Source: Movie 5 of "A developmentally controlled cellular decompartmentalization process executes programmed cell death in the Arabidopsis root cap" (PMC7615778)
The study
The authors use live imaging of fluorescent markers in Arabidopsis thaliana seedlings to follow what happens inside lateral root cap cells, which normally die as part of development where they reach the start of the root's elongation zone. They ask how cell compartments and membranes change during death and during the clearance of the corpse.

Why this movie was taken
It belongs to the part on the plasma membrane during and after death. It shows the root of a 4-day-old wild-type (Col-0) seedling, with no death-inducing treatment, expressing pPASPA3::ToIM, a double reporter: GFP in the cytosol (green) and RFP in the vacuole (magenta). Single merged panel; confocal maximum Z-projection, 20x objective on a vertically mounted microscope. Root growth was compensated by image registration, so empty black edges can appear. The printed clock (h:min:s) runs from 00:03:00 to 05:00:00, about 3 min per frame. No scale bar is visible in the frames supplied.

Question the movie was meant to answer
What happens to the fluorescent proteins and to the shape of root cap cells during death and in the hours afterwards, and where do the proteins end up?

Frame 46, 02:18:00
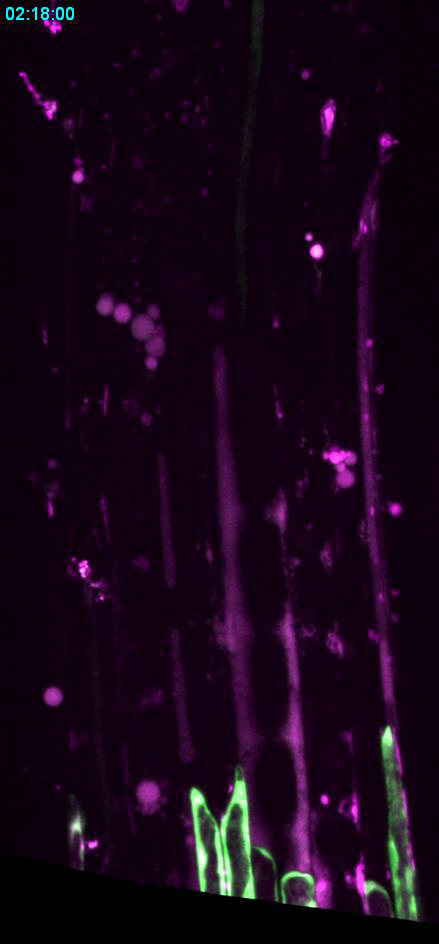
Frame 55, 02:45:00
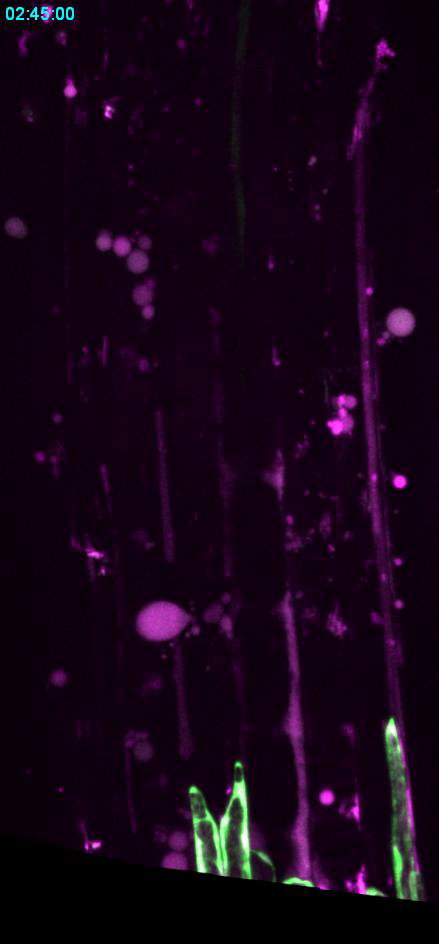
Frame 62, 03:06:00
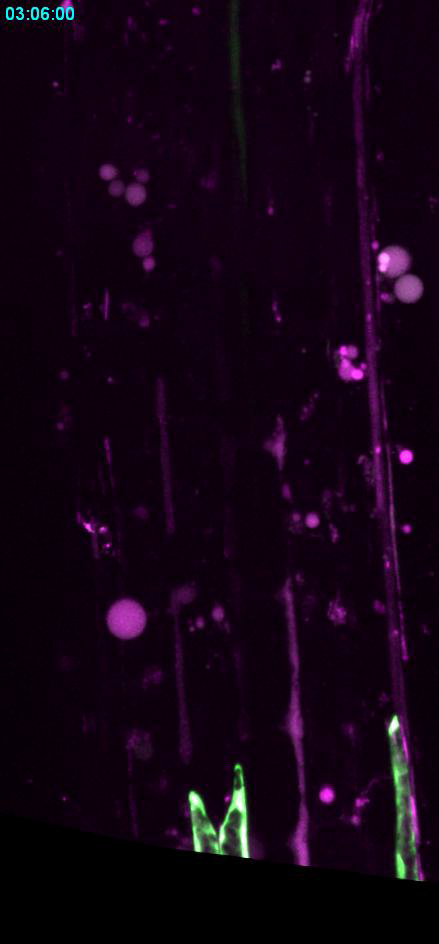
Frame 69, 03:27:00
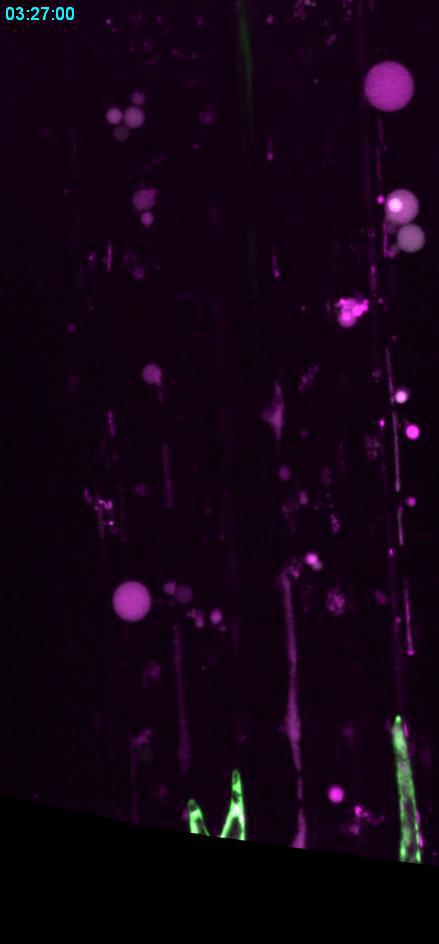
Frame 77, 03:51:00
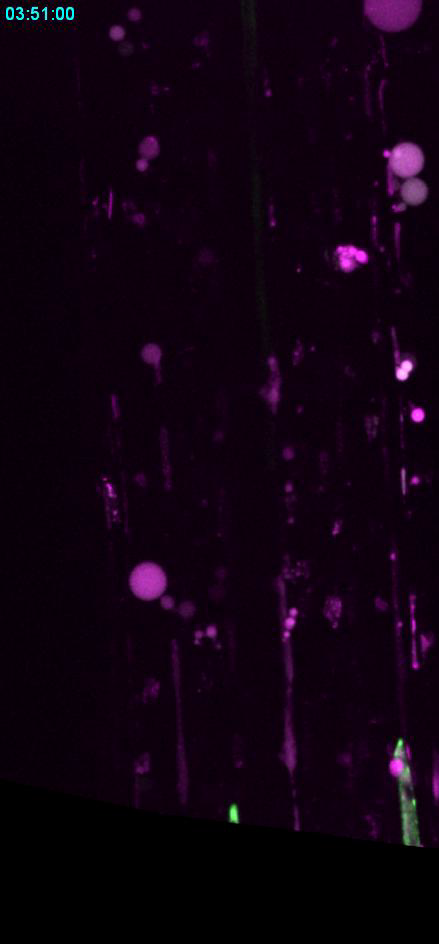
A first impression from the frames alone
Neighbouring corpses breach or split at about the same axial level, possibly a mechanical node set by the underlying cells. Seen: the central corpse blebs (about frames 44-46) and expels its teardrop (frame 55) at a level where RFP deposits form a crosswise row. The break between the two retained segments of the left neighbour lies near this level. More than an hour later the midline corpse sheds its droplet cluster (frames 77-86) at nearly the same level. Earlier, dark bays and wider nodes alternated along these corpses, and the nodes roughly matched the crosswise rows. Inference: end-wall grooves between underlying epidermal cells may hold corpse contents while bulging cells squeeze the stretches between them, so the breach site would be imposed from outside and not be random. The notes suggested local breaches and pressing neighbours, but not a shared level.

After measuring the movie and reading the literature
Dead cells share bulges, not breaking points
In one root, two neighbouring dead root cap cells bulge and narrow at matching levels, perhaps because living cells press on them, but most places where dead cells leak or snap are not at one shared level.

The claim of a shared breach level is not supported. At most 3 of 7 breach sites in three corpses lie at the shared row, and the test of bleb position against nodes was not significant (mean 0.166 of the spacing against 0.25 by chance, p = 0.098). A wall marker and unprojected stacks would be needed to test the cause, and neither is available here.

What is real is the shape of the corpses. The central and midline corpses alternate between wide nodes and narrow waists around dark oval bays. At frame 44 the nodes lie at 520, 637 and 738 px in one and 521, 637 and 737 in the other; width agrees. Profiles correlate at 0.68-0.81 over frames 30-52, a little inflated because the measuring windows overlap. The simplest reading is that living epidermal cells bulge between the two corpses and mould both. That is an inference. The other adjacent pair does not match: the left neighbour has a different register.

Two events fit the first reader's claim well. The central corpse blebs at y 640 in frame 44, 3 px from its node, and empties at frame 55. The left neighbour snaps at 642-638 in frames 36-37, near the central node at 648. A small midline droplet at frame 68 may be a third.

The rest speak against it. The left neighbour's snap is almost midway between its own nodes at 588 and 705; a second waist snaps too, and its main extrusion was far above. The midline corpse first breaches at frames 46-48 on a thin bridge in the middle of a bay. Its later droplets start at frame 75, y 615, a quarter of a pitch below its own node at 571-577. They look level with older sites only because the row has sheared: the midline node moved 66 px, the right-hand deposit about 47. A count of three blebs within 10 px of a node gave p = 0.045, but that cut-off was chosen afterwards and one event may fail it.

None of the five other movies opened can test this: they are short and use other markers. The source paper shows the same vesicles in Figure 2I and suggests that stretched corpses bleb; I found nothing there on position. Searches found no other report, but Fendrych 2014 could not be read.

What remains is a modest, single-root observation: one pair of corpses shares its bulges.

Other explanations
1. One external node imposes the breaches (first reader). For: at most 3 of 7 sites, with the left snap and central bleb within about 10 px of the central node. Against: 4 of 7 sites elsewhere; the left snap is mid-bay in its own register; the row shears. About 0.1.
2. Blebs prefer nodes, snaps occur at waists. For: two bleb sites (left frame 22, central frame 44) are within about 3 px of a node; three bridges failed at waists. Against: p = 0.098, two of five bleb sites clearly off-node and a third doubtful, one root. A snap at the thinnest point is nearly true by definition. About 0.3, overlapping with the best explanation.
3. Necking of fluid threads without the epidermis. For: retained segments, thin bridges, bead-like droplets. Against: two corpses hold matching nodes through frames 30-52. About 0.2 as sole cause.
4. Artefact. Rigid-body registration leaves differential drift; projection may line up deposits of different depth, which cannot be excluded. Window overlap inflates r but does not create bulges that are visible separately. Under 0.05 for the nodes, appreciable for the row.
5. Droplets drifted from their exit. Applies to the free teardrop; the attached bleb and local midline droplets appear in place.

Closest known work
Nearest: PMC7615778 (source; passages read, Figure 2 viewed). Same movie; reports blebbing and suggests stretching. Left as new: the matching nodes of one corpse pair and the measured breach positions.
PMC10980337 (opened, passages): commentary; clearance by blebbing vesicles; nothing on position found.
PMC11556792 (opened, passages): corpse clearance limits fungal colonisation; nothing on moulding or breach position found.
Fendrych et al. 2014, the original root cap death paper, did not appear in the searches and was not read; it may show similar corpses.
PMC9245187 (title and opening only): organelle clearance and separation of living root cap cells, a different process.
Searches in checks returned no paper on corpse moulding or breach sites.

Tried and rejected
Automatic detection of new droplets over the whole field was dominated by moving debris on the flanks and its output was cut off at frame 68; used only to date events checked by eye. Template tracking of the midline node failed after about frame 62 (low scores, sideways jumps); profile peaks were used instead. Not run because the call limit was reached: a test of all deposits against node levels, so the row is confirmed by eye only; a repeat of the profile correlation with non-overlapping windows; and a blind listing of all breaches.

